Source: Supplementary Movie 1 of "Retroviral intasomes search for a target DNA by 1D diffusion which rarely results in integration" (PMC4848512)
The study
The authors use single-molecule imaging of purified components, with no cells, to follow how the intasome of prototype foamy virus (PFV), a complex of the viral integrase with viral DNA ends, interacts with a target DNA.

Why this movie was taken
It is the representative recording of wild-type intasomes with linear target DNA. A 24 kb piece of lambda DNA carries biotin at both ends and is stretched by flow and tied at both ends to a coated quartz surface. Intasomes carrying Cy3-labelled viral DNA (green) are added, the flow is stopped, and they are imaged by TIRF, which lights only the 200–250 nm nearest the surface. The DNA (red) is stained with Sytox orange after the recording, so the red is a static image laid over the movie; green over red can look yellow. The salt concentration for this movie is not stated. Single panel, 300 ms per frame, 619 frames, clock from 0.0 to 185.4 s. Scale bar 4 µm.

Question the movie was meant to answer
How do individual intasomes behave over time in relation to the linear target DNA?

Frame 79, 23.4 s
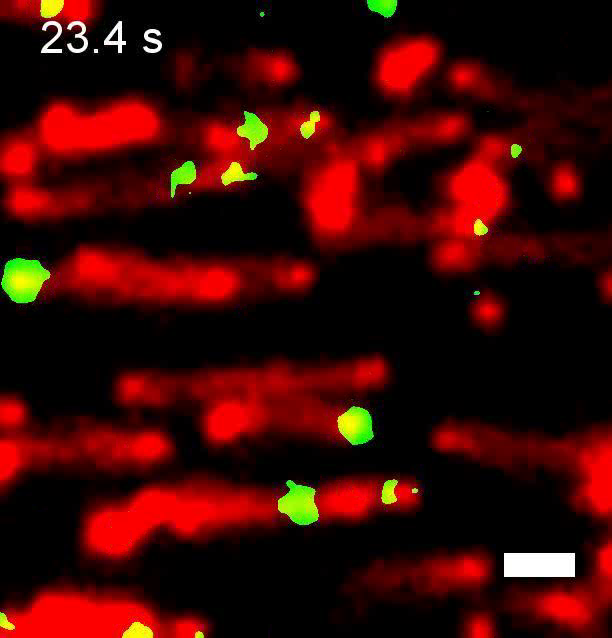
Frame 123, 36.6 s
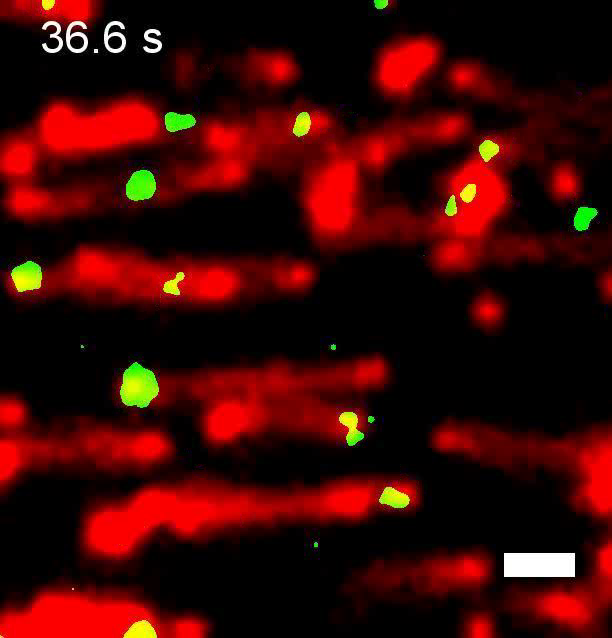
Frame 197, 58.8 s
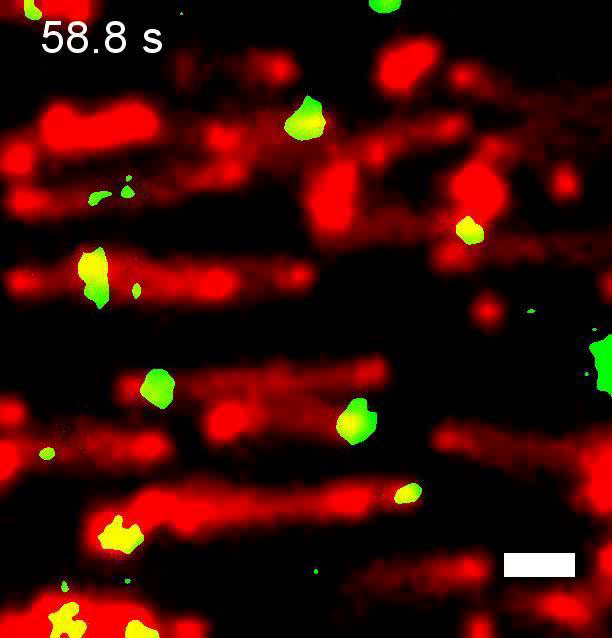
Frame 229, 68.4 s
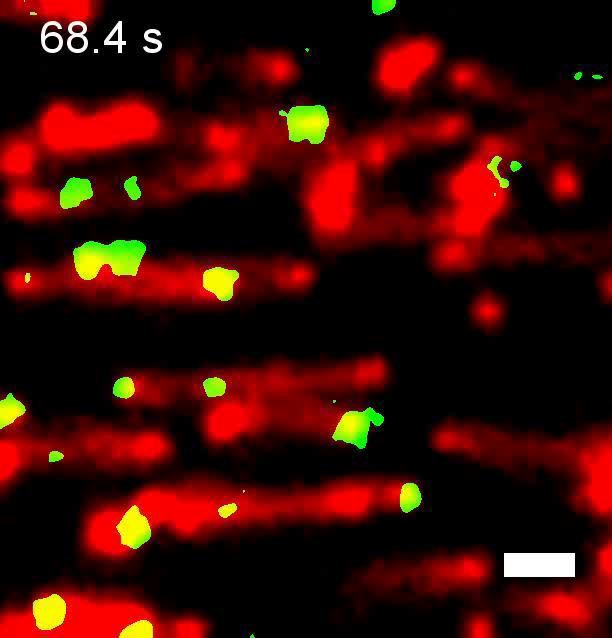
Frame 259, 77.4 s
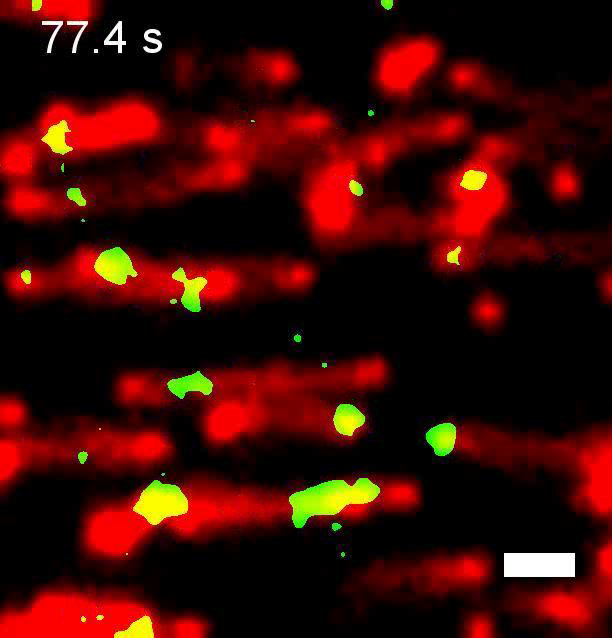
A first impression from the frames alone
A complex arrives early and then stays at one place to the end, a neglected candidate for stable capture or strand transfer. Frames: no Cy3 is seen at this point at 0.0 or 4.8 s. A signal is there by 10.8 s, and one is seen near the same place in nearly every later sampled frame through 185.4 s, about 175 s. A second signal nearby on the same DNA (58-68 s and 142-169 s) changes shape and place. Inference: it arrives on DNA and does not leave, as expected after strand transfer. The earlier notes did not discuss it. Adsorption, trapping in collapsed DNA or serial replacement are equally possible, and the image edge cuts it off.

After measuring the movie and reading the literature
One viral complex arrives, stops and stays put
A glowing viral integration complex appears on a dense patch of DNA at the image edge about 10 seconds in, shifts for about two seconds, then sits at one spot for the remaining 172 seconds; the cropped movie cannot show whether it joined the DNA or simply stuck there.

What decides the first reader's idea cannot be run here: no high-salt wash, no inactive-integrase movie, and the image edge hides the spot's y centre. The one substitute I could run, jitter of its visible upper boundary, showed no excess motion (81-129 nm, against 122 nm for a spot cut off by the top edge and 221-230 nm for an isolated spot cropped to match). It would have missed added motion below about 150 nm, so it speaks only weakly against attachment to a swaying DNA.

The observation itself is solid, for one spot in one movie. It is absent in 17 of 17 decoded frames to frame 33 and present in 293 of 293 from frame 35 to the end, about 175 s. Only every second frame was available, so one-frame gaps are possible. Position changes for about 2.4 s, then stays at x = 138 px within 50 nm.

It truly stops. Its mean square displacement in x is flat at about 0.03 um2 from 0.6 to 24 s, whereas sliding intasomes measured the same way rise to 1-5 um2. This is not ordinary searching. Among 11 sites occupied for at least 50 s, only 3 are this fixed; the other 8 wander.

How it arrived is less clear than I first wrote. Frame 35 holds two blobs, one already at the final position. If the larger one is the same molecule, it jumped 2 um in 0.6 s, 6.6 times the expected sliding step. A slide preceding arrest, as in the authors' half-site example, is not shown.

The cause of arrest is untested. Strand transfer is reasonable, since PFV strand transfer complexes are very long-lived. Against it stand a base rate of 3 potential half-site events in 812 searches, no excess y motion, and residence tails of about 200 s for catalytically inactive intasomes at low salt, which show that long stay alone does not imply chemistry. Dense stain covers much of the field, so overlap with DNA is weak evidence. I put adsorption or trapping at about 63% and half-site transfer at about 13%. Yet no comparator is known to be adsorbed, so that too is inference.

Serial replacement is disfavoured but not excluded: other spots merge with it around frames 389-401 and 605-615. The size drop at frame 289 may be bleaching or a shift across the crop.

The source paper reports this class of behaviour in Fig 5 and Movie 2, not this spot. What is new is one weaker, uncounted candidate.

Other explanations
1. Half-site strand transfer, about 13%. Needs (a) 1D slide before stopping, (b) y-motion above stuck dye, (c) resistance to high salt, (d) absence with inactive integrase. (a) unsupported: 6.6-sigma jump or two blobs. (b) came out with no excess, but blind below about 150 nm, larger than the published half-site effect. (c,d) not runnable here. FOR: halts like Movie 2; PFV strand transfer complexes are extremely long-lived. AGAINST also: base rate 3 of 812. 2. Stable capture without chemistry, e.g. at a nick or gap, about 7%: known for PFV, but stable-yet-transient there and no lesion shown here. 3. Serial replacement, about 6%: two merges and undecoded frames leave it open; no gap in 293 of 293 frames and position within 50 nm speak against. 4. Unusually long ordinary search, about 4%: residence bins reach about 170 s at 35 mM, but searches diffuse and this x-MSD is flat. 5. Stuck aggregate, about 5%: PFV intasomes aggregate; size not unusually large. 6. Concerted integration, about 2%: predicts wide x,y motion (Fig 5a,c), not seen.

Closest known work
Nearest: PMC4848512 (opened; source): same move-then-stop class with uncropped x and y tracking. Left as new: only one more, weaker, uncounted candidate in Movie 1. PMC6802197 (passages opened): PFV capture virtually irreversible, strand transfer complexes extremely long-lived; magnetic tweezers on supercoiled DNA, no spot imaging. PMC10624929 (passages opened): PFV capture at nicks and gaps, prolonged FRET assigned to strand transfer, often ending in photobleaching; has the proximity readout lacking here. PMC13020977 (passages opened): MMTV intasomes, same assay; no concerted events in 322 searches, immobile aggregates on DNA at 2 nM. PMC6333793 (passages opened): PFV aggregation in bulk, supports a sticking rival.

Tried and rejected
Duplicate-frame artefact: none in decoded frames. Threshold artefact: same result at 60, 100, 180. Drift: x stable within 50 nm. Dye counting from area: rejected, green is thresholded and the spot is cropped. Full y tracking: impossible; the upper-boundary substitute was run and has power only from about 150-200 nm. Off-DNA spot (547,70; red 1) as adsorbed control: rejected, jitter 390/323 nm. My earlier wording that other spots generally stop and stay is narrowed to 2 other of 11 long sites. My earlier 'slide then stop' is withdrawn as unproven. First site survey was swamped by the scale bar, redone masked. MSD outliers over 600 nm were removed for stationary spots only.

